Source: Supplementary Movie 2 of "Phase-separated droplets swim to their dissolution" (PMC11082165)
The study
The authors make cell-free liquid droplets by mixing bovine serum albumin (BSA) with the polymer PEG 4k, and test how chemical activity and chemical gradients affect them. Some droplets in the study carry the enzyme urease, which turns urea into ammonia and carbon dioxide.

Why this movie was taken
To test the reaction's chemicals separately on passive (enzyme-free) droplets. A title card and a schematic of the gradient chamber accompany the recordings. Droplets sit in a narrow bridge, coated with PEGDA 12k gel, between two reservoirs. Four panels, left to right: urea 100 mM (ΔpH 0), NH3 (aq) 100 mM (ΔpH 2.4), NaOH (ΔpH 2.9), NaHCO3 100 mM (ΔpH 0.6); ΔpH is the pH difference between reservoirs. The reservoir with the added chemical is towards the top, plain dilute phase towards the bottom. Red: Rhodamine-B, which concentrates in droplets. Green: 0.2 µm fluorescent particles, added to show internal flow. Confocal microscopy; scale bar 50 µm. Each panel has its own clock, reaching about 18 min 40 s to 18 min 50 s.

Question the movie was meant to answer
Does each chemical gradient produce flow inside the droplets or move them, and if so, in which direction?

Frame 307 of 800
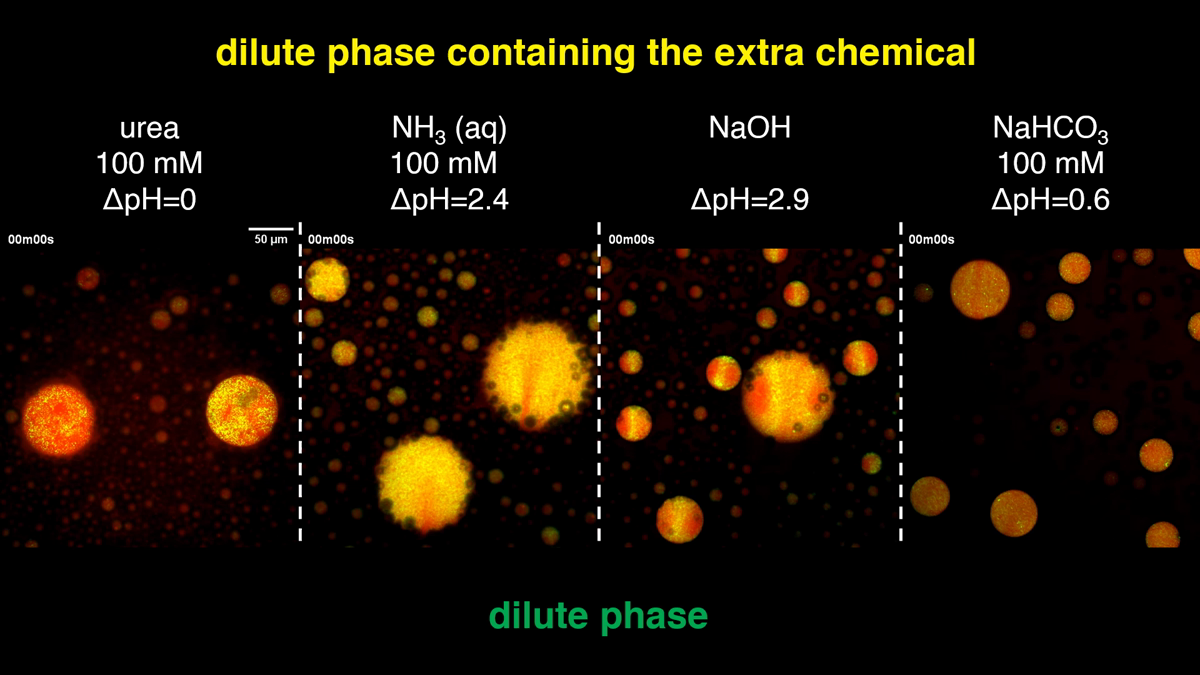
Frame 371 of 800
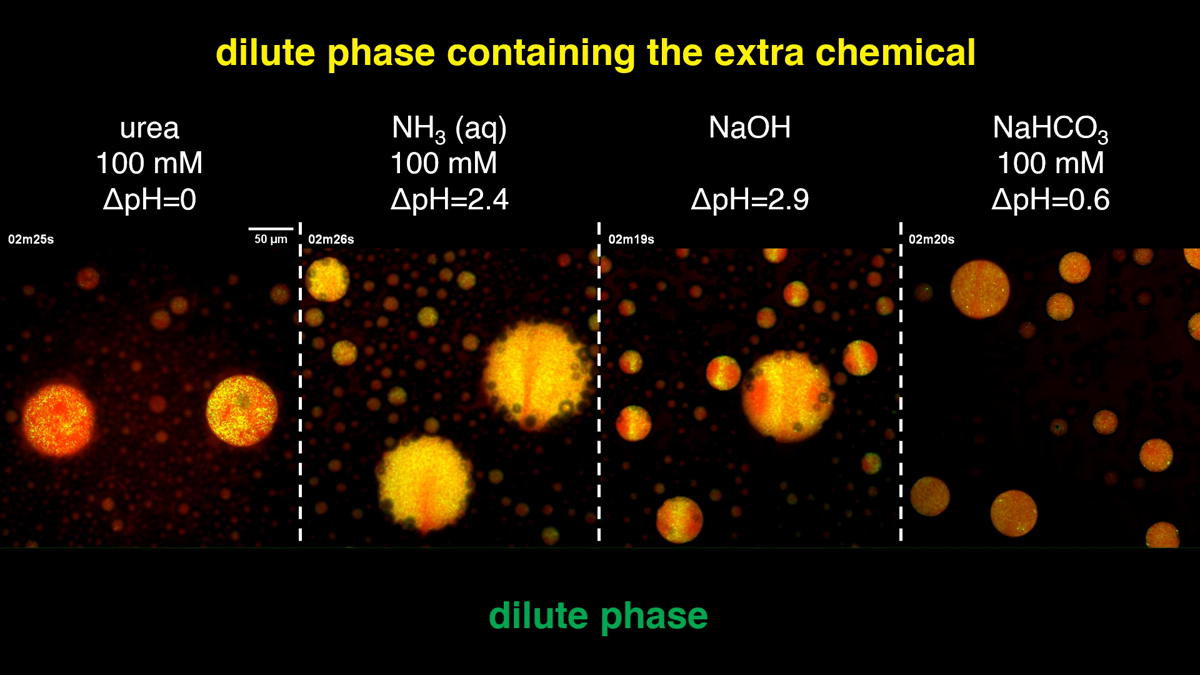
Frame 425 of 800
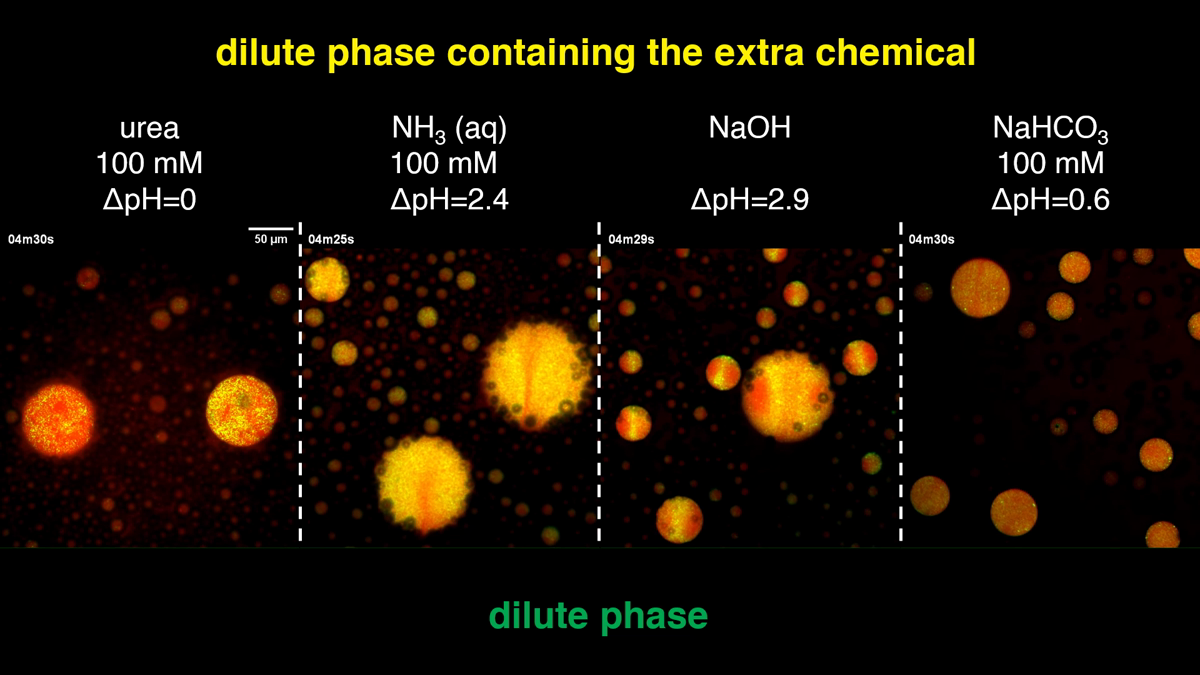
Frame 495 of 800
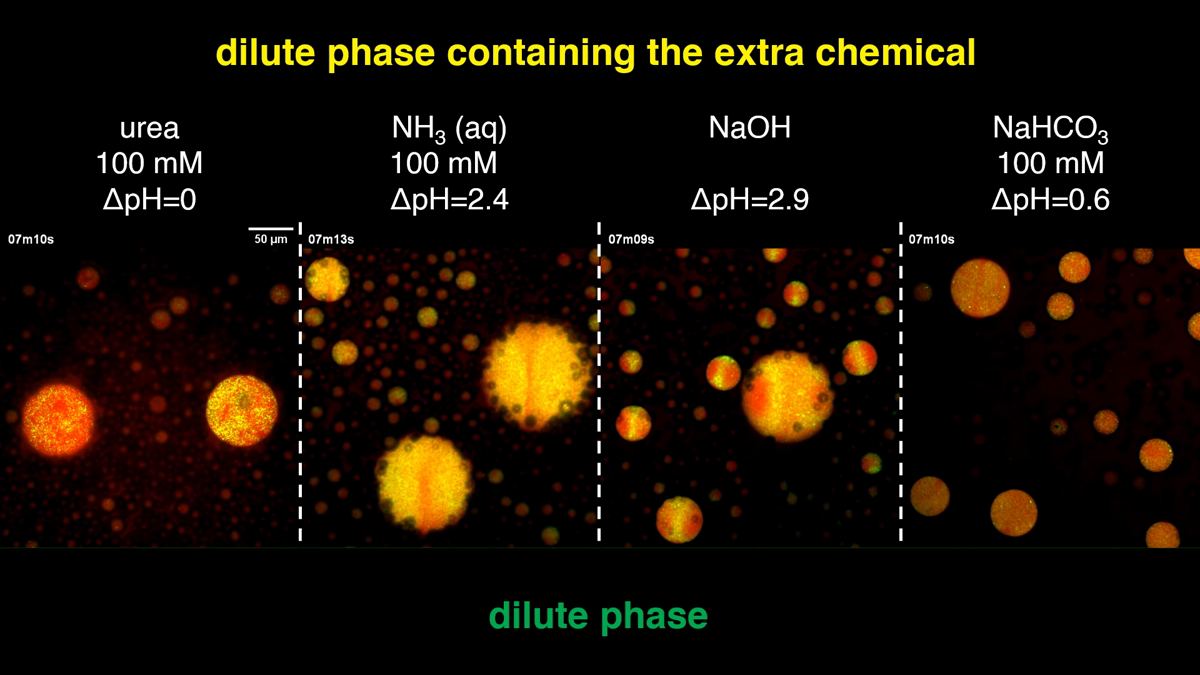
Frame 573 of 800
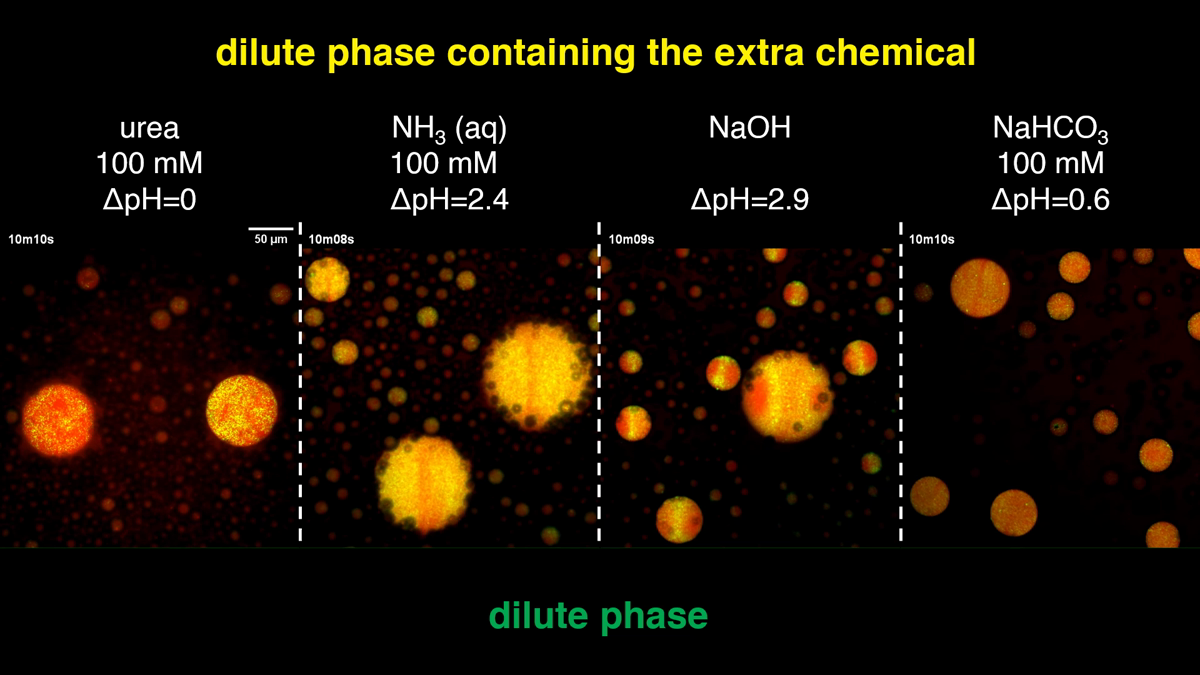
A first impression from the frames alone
Strong internal circulation with almost no propulsion. Seen: ammonia cores stream at about 0.13-0.18 µm/s and the large NaOH core at 0.27-0.36 µm/s for almost 19 min, yet large droplets shift by no more than about 2 µm. Established: a free, force-free spherical drop driven at its surface should swim at a speed comparable to its core flow. At about 0.16 µm/s that means on the order of 100 µm or more over the recording. Inference: the shortfall is more than tenfold, which seems large for ordinary extra drag near a wall. Candidates are partial wetting or pinning on the gel, support by small droplets beneath, an opposing diffusio-osmotic flow along the gel, or an interface too slow to propel. This weakens the notes' simple 'drag near the gel' explanation.

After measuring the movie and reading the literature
Droplets churn inside but stay stuck in place
In weak chemical gradients, all four large protein droplets measured churned inside for about 19 minutes but moved less than 2 micrometres, most likely because they cling slightly to a gel thought to be almost non-stick, though the contact itself was not seen.

What is not tested comes first: nobody here sees the contact between droplet and gel, and flow outside the droplets could not be measured. The cause below is inferred.

What is seen is clear. A droplet pulled by a gradient in surface tension should travel at about two thirds of the speed of its inner stream. In Movie S2 the inner streams run at 0.13-0.16 um/s in ammonia, 0.36 in sodium hydroxide and -0.07 in bicarbonate, with almost nothing in urea, throughout. Yet 4 of 4 large driven drops shift only 0.5-1.5 um in about 19 minutes. Free swimming would give 55-267 um. The first reader's observation, and the doubt that ordinary drag explains it, hold.

Sticking fits best. Small droplets on the gel barely diffuse in all four panels, undriven urea included, and the method recovers injected motion. The free value rests on an assumed viscosity. In Movie S1, on the same type of gel, three drops of 16-22 um radius stream at 0.5-0.8 um/s and move 0.00-0.12; one stays put in every window through 143 s, while a larger drop in the same clip moves at about 0.8-1.0. In Movie S4, 23 of 34 drops have a held window, 9 of 34 later or elsewhere move faster than 0.2 um/s, and 7 of 34 show both. A 17 um drop creeps while its core speeds up to 1.1 um/s, then jumps.

Several results go against a simple on/off switch. S4 speed ratios are graded, with median 0.20 over 91 windows. Release there coincides with dissolution, which changes viscosity and tension as well. The S1 swimmer is one merging drop with noisy ratios. The paper's Fig. 1d shows satellites moving smoothly down to about 0.2 um/s. So I claim holding, not a sharp threshold, and only for the drops counted.

The source paper shows the inner flow with drops in place (Fig. 2b-d) but calls it swimming. It states pinning only for the other coating, and S4's card says swimming needs large amounts of base. A referee asked about the substrate. The nearest paper, PMC10586374, measured small retention on this gel and called pinning negligible; scaled by volume, that retention could be about 12 pN, above the 1-2 pN needed here (inference). What remains new is modest: residual stickiness may decide whether weakly driven condensates move, so inner flow alone should not be read as swimming.

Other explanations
(a) Wall drag or lubrication alone: about 8%. For: drops sit on a gel, and S4 ratios are graded. Against: shortfall of 37-475 times, a large drop in S1 moves near its core speed, small droplets barely diffuse.
(b) Opposing flow in the dilute phase or along the gel: about 6%. For: green streaks outside drops in Fig. 2c; early S4 creep independent of drop size suggests some background or gel motion. Against: it would have to cancel drops with different core speeds and cannot suppress diffusion in urea. Not measured directly; my projections showed no usable outside tracers.
(c) Small droplets crowding or supporting the large ones: about 10%. For: dark discs ring the NH3 and NaOH drops. Against: NaHCO3 and S1 drops are held without such rings.
(d) Interface or bulk-driven flow that does not propel: about 4%. For: a bulk mechanism was proposed for such drops. Against: the same kind of drop travels in S1 and S4.
(e) Movie stabilised: about 2%. It cannot hide size-dependent swimming, since large and small drops keep their relative places.
(f) Stage tilt balancing propulsion: below 1%; it would have to hold for opposite flow directions and in urea.

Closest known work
Nearest: PMC10586374 (opened in part), the PEGDA 12k coating paper. Same: BSA drops on the same gel, with small measured retention (down to about 0.5 nN; sliding below 1 degree tilt; hysteresis bounds 11-28 degrees; occasional defects). Differs: concludes negligible pinning and has no driven inner flow. Left as new: that this residual holding may be enough to stop gradient-driven condensates.
PMC11082165 (source, opened): same drops; circulating stuck drops on PEGDA 700, swimming on PEGDA 12k; no account of held drops on PEGDA 12k. PMC8560906 (opened in part): urease-BSA drops with about 0.1 um/s inner flow; Marangoni and bulk mechanisms; passages read do not treat a release threshold. PMC12333417 and PMC11223496: not opened, search results only; Marangoni vortices in sessile drops, and condensate diffusiophoresis. Five searches found no report of it.

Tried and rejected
Loose small-droplet tracking gave wide spurious displacement tails; replaced by size-selected registration with an injected-motion control. S4 core speeds were first capped at 0.41 um/s; redone with one-frame lag. S1 core speeds were first quantised at 0.37 um/s and gave a swimmer ratio of 0.69; the sub-pixel rerun gave scattered ratios about 0.7-1.3 plus unusable windows near merging, so the match to 2/3 is withdrawn. A clean threshold was tested by counting S4 drops and was not found (7 of 34 show both states). S1 third clip gave one weak track and was not used. Outside tracers could not be followed. S3 was not analysed.

